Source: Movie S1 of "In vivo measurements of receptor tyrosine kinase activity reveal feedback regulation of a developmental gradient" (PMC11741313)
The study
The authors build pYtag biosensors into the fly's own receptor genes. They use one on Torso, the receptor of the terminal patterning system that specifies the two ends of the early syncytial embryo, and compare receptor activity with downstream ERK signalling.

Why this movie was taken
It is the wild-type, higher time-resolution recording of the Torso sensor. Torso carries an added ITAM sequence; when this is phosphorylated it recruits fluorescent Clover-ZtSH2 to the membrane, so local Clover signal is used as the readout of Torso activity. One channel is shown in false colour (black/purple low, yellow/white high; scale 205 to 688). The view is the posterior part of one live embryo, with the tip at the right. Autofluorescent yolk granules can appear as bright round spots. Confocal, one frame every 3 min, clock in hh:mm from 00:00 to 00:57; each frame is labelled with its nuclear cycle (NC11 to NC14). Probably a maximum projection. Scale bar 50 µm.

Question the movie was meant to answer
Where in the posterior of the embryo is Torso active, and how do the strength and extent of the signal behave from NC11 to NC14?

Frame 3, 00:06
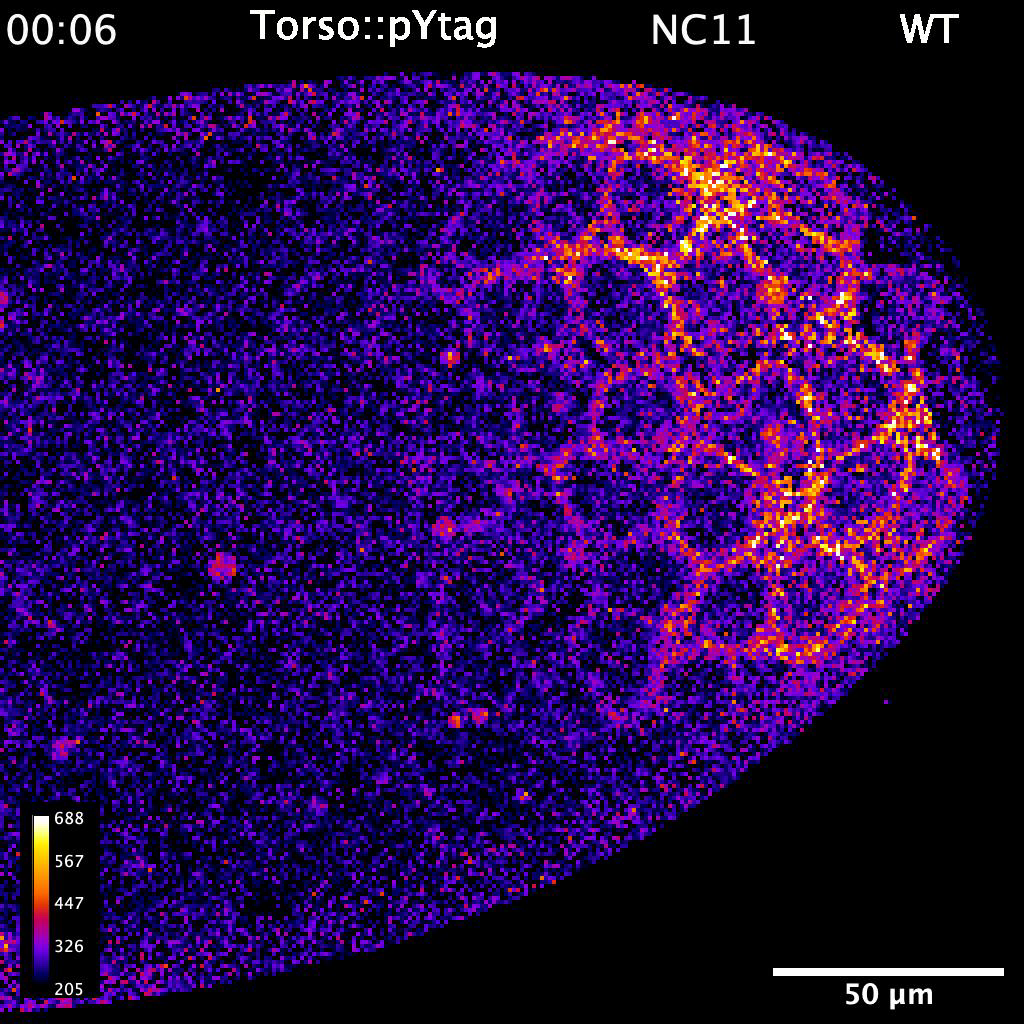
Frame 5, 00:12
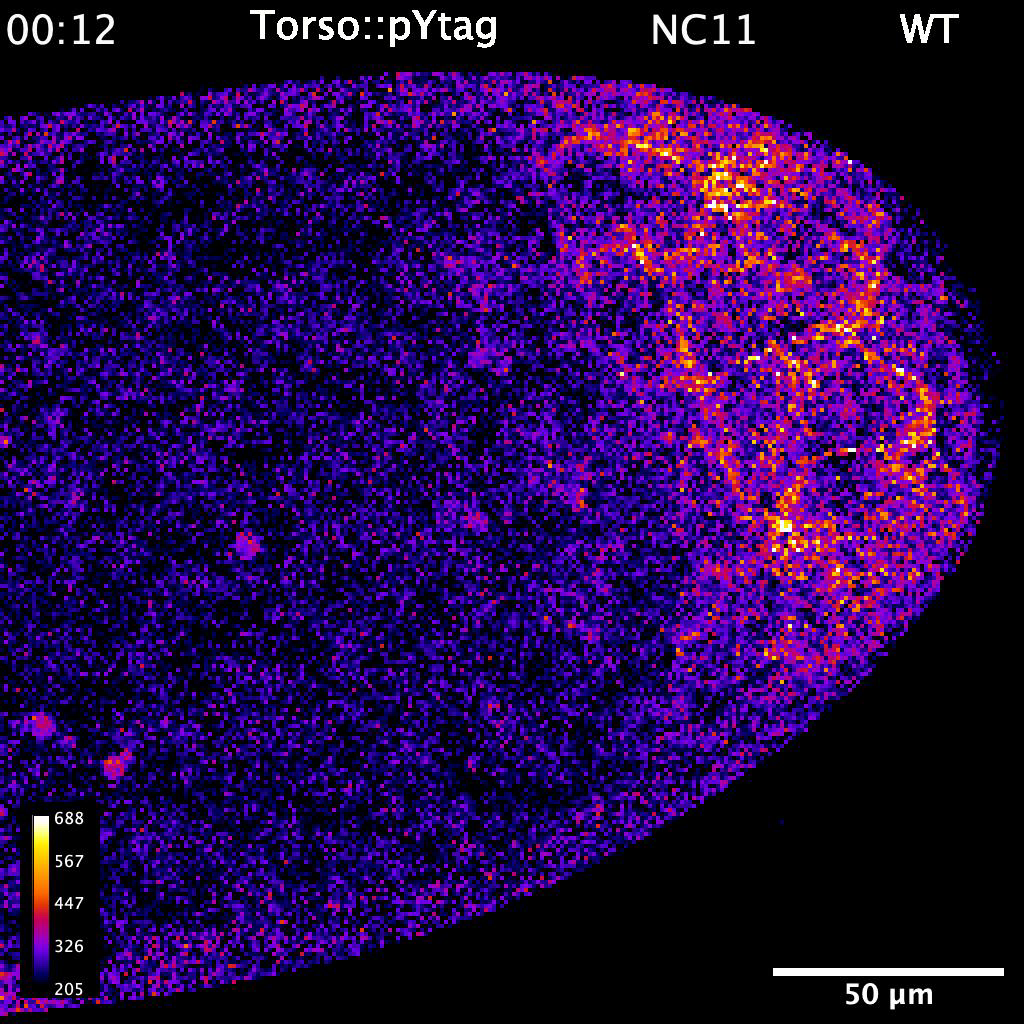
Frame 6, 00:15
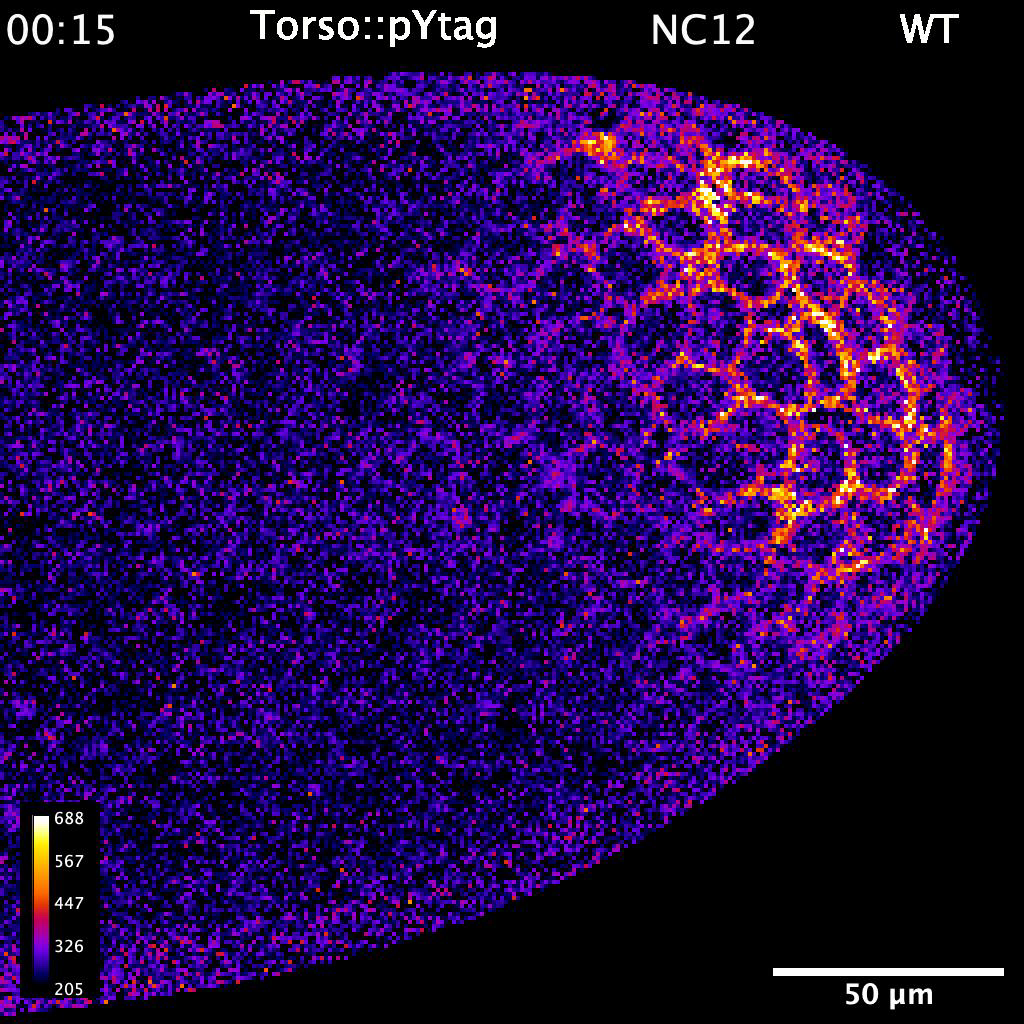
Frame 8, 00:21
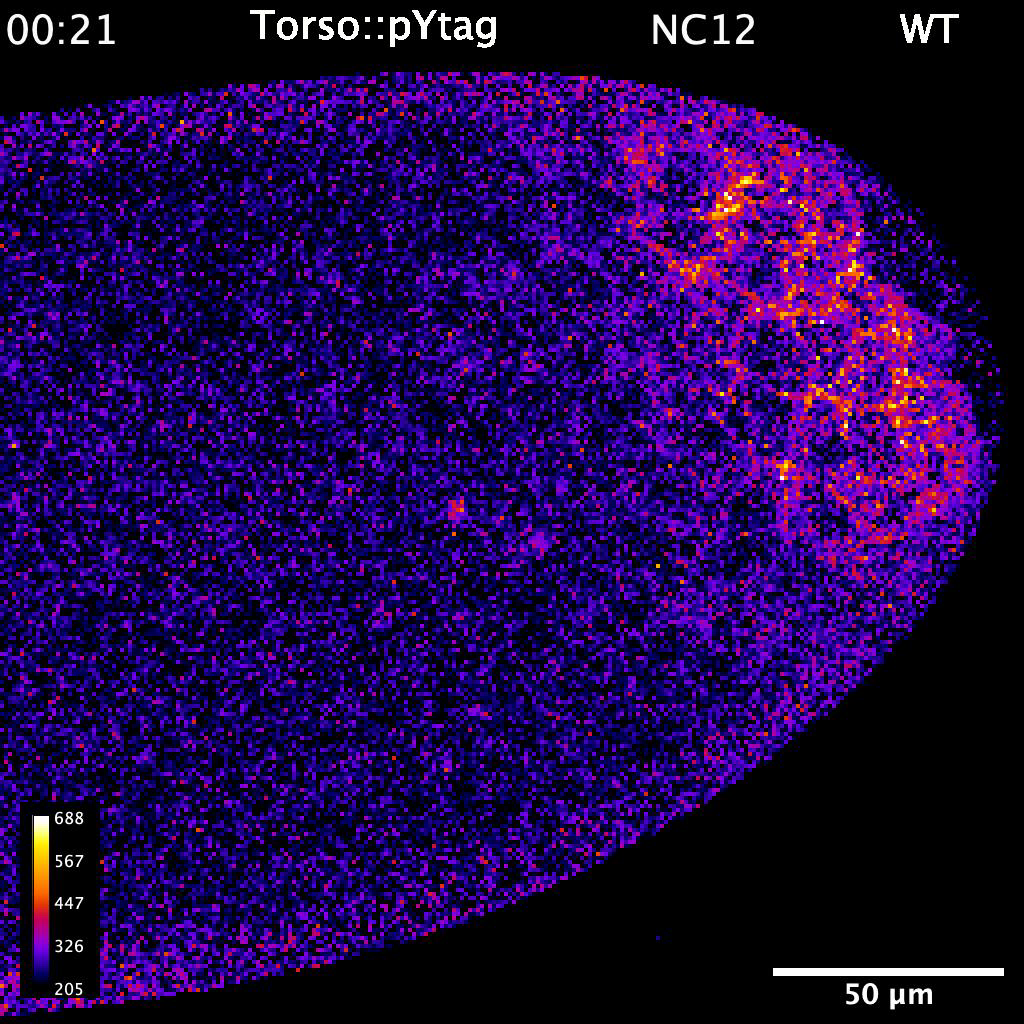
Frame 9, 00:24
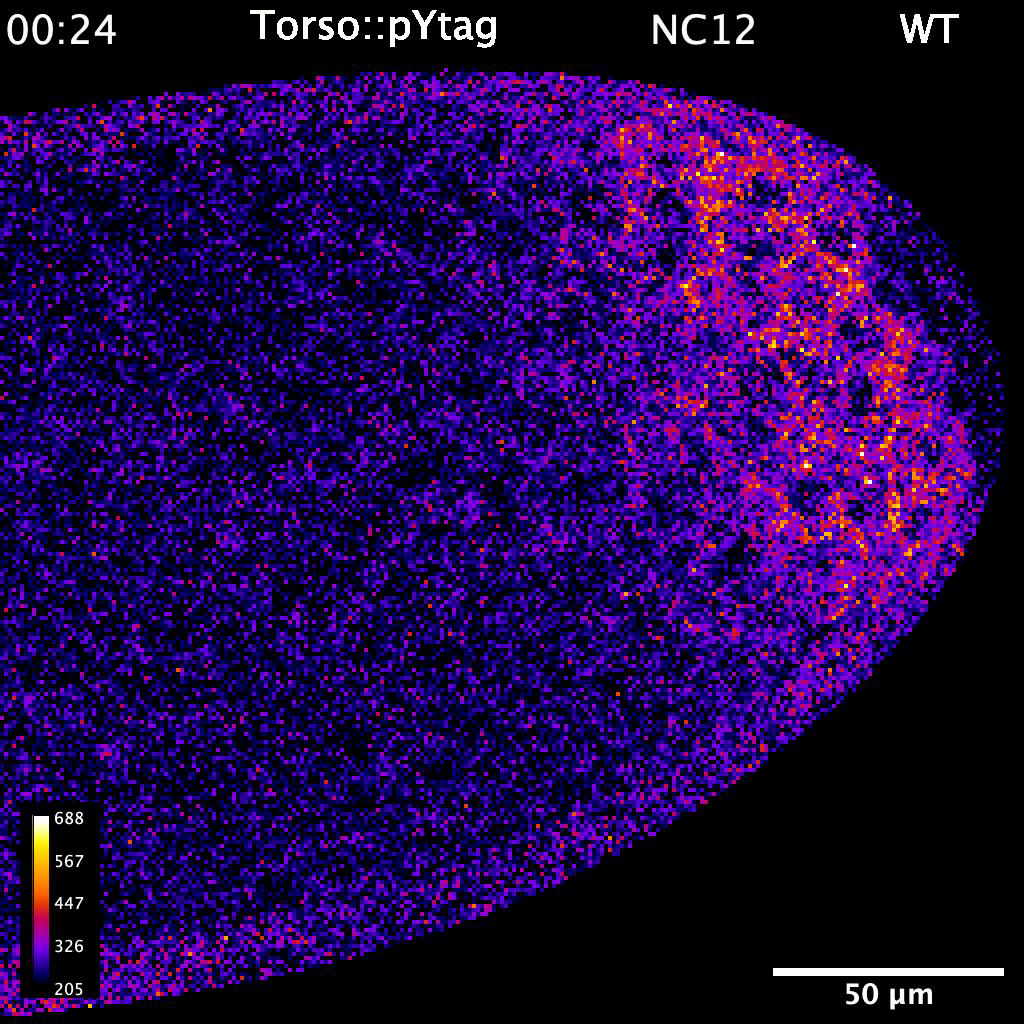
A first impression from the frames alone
Active Torso signal recovers less in each cycle after NC12, then fades in NC14 although the mesh stays in place. Seen: brightest outlines are similar in NC11 and NC12, weaker in NC13, and weaker again in NC14. From 00:48 to 00:57 the cap keeps losing its excess over mid-embryo while the fine mesh holds its position and the mid-embryo haze does not fall. Known: membrane is withdrawn between syncytial cycles, which can explain a dip but not a shrinking recovery. Inference: phosphorylated Torso per membrane area declines from about NC13, through ligand depletion, receptor removal or feedback from downstream signalling. The NC14 fade is the best evidence because furrow withdrawal cannot easily explain it. The higher late signal in the companion ksr RNAi embryo, mentioned in the summary, would favour feedback over bleaching.

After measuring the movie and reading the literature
Torso receptor signal fades cycle by cycle
In one wild-type fly embryo the signal of active Torso receptor at the rear tip comes back weaker in nuclear cycles 13 and 14 and fades further late in cycle 14 while the membrane mesh stays in place; the source paper already reports the decline across cycles in many embryos and attributes it to negative feedback from the ERK pathway.

Torso marks the two ends of the fly embryo, and its sensor glows at membranes where the receptor is phosphorylated. The first reader saw this glow recover less in each cycle after NC12 and fade in NC14 while the membrane mesh stayed put. Two tests that the causal claim needs cannot be run on these movies: there is no membrane marker and no channel for total Torso, and each genotype is a single embryo.

The observation holds. Brightest outlines above mid-embryo peak at 240, 249, 191 and 117 units in NC11 to NC14. By cycle mean, NC13 is below NC12 and NC14 below NC13 in 15 of 15 choices of cap region. From 00:48 to 00:57 the raw cap falls 12 units, mid-embryo rises 2, and the mesh is recognisable from frame to frame. Two details are weaker. Equality of NC11 and NC12 depends on the region (ratio 0.68-1.15), and counted from the first NC14 frame the raw cap does not clearly fall; much of that lost excess is rising background, which the paper also finds in embryos without Torso activity (S2B).

The ksr RNAi embryo, whose ERK pathway is blocked, keeps more signal than wild type in 15 of 15 matched regions. It shows no decline in 9 of 15, but does decline in the 6 regions chosen on early cycles, probably because the active domain narrows. The NC14 fade is therefore not the best evidence for feedback, as the reader thought: contrast in the last four frames differs between genotypes (0.72 against 0.94), but from the first NC14 frame it does not (0.76 against 0.81).

The paper supplies the missing tests. It states the decline citing this movie and plots it in ten embryos (Fig 3). Amplitude stays high in ten ksr RNAi embryos and falls on optogenetic Ras activation (Fig 4). Embryos imaged only in NC14 are no brighter, and total Torso does not fall (S3). The published version repeats this and leaves the mechanism open.

Seen: a decline across cycles and a late NC14 fade in one embryo, with less decline in one ksr RNAi embryo. Best explanation, from the paper: ERK-dependent negative feedback on Torso phosphorylation; the reader's alternatives of receptor removal and ligand depletion fit less well. Untested: whether the late NC14 fade shares that cause. Only this fine time course is left as new, and it is too thin to claim. The finding is real and already reported.

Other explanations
1. Photobleaching, about 0.03. Against: mid-embryo does not fall; embryos imaged only in NC14 are no brighter (S3A); ksr RNAi persists through 24 frames.
2. Loss of total Torso, about 0.03. Against: Torso::sfGFP slightly rises (S3D). Limit: its signal drops at the poles through curvature, so a local loss at the tip is harder to exclude.
3. Ligand depletion or trapping as main cause of amplitude loss, about 0.06. For: the paper invokes trapping for the narrowing, and fixed early-cycle regions decline in ksr too. Against: ksr amplitude stays high with unchanged width.
4. Membrane geometry or furrow withdrawal, about 0.03 for the trend. It can explain dips within cycles; ksr embryos pass through the same cycles. No membrane marker, so not directly tested.
5. Rising background membrane signal. Real: background rises to about 1.2 x NC11 in NC14 in WT and also in tsl4 without Torso activity (S2B). It explains much of the excess lost over all NC14 in WT and f20-f24 in ksr (raw cap -2.8, mid +20.4), but not the raw cap fall of 61 from NC11 to NC14 or of 12 in f17-f20.
6. Focus shift or pole cells covering the cap: no focus measure available, not excluded for the last four frames; unlikely for the trend because the paper sees it at both poles (Fig 3E).

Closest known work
PMC11741313 (source; opened): same decline, same feedback explanation, bleaching and total-Torso controls. Differs only in one value per cycle.
PMC12356409 (Cell Reports version; opened in passages; its figures not viewed): same, plus one-copy sensor and FRAP; feedback mechanism unknown.
PMC13390627 (abstract opening only): GCL degrades Torso at the posterior pole for germ cells; different process.
PMC13252119, PMC10028984 (abstract openings only): downstream ERK dose and target genes.
Left as new: only the time course inside NC14, in one embryo.

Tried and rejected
Whole-cap mean: diluted by tissue outside the cap and by haze. NC14 loss of excess as stand-alone evidence for feedback: rejected, since ksr RNAi also loses excess (f20->f24 0.79 [0.71-0.87]) as background rises. Claim that ksr RNAi simply lacks the decline: narrowed after 6 of 15 regions declined. Saturation, bleaching and mesh drift checked.

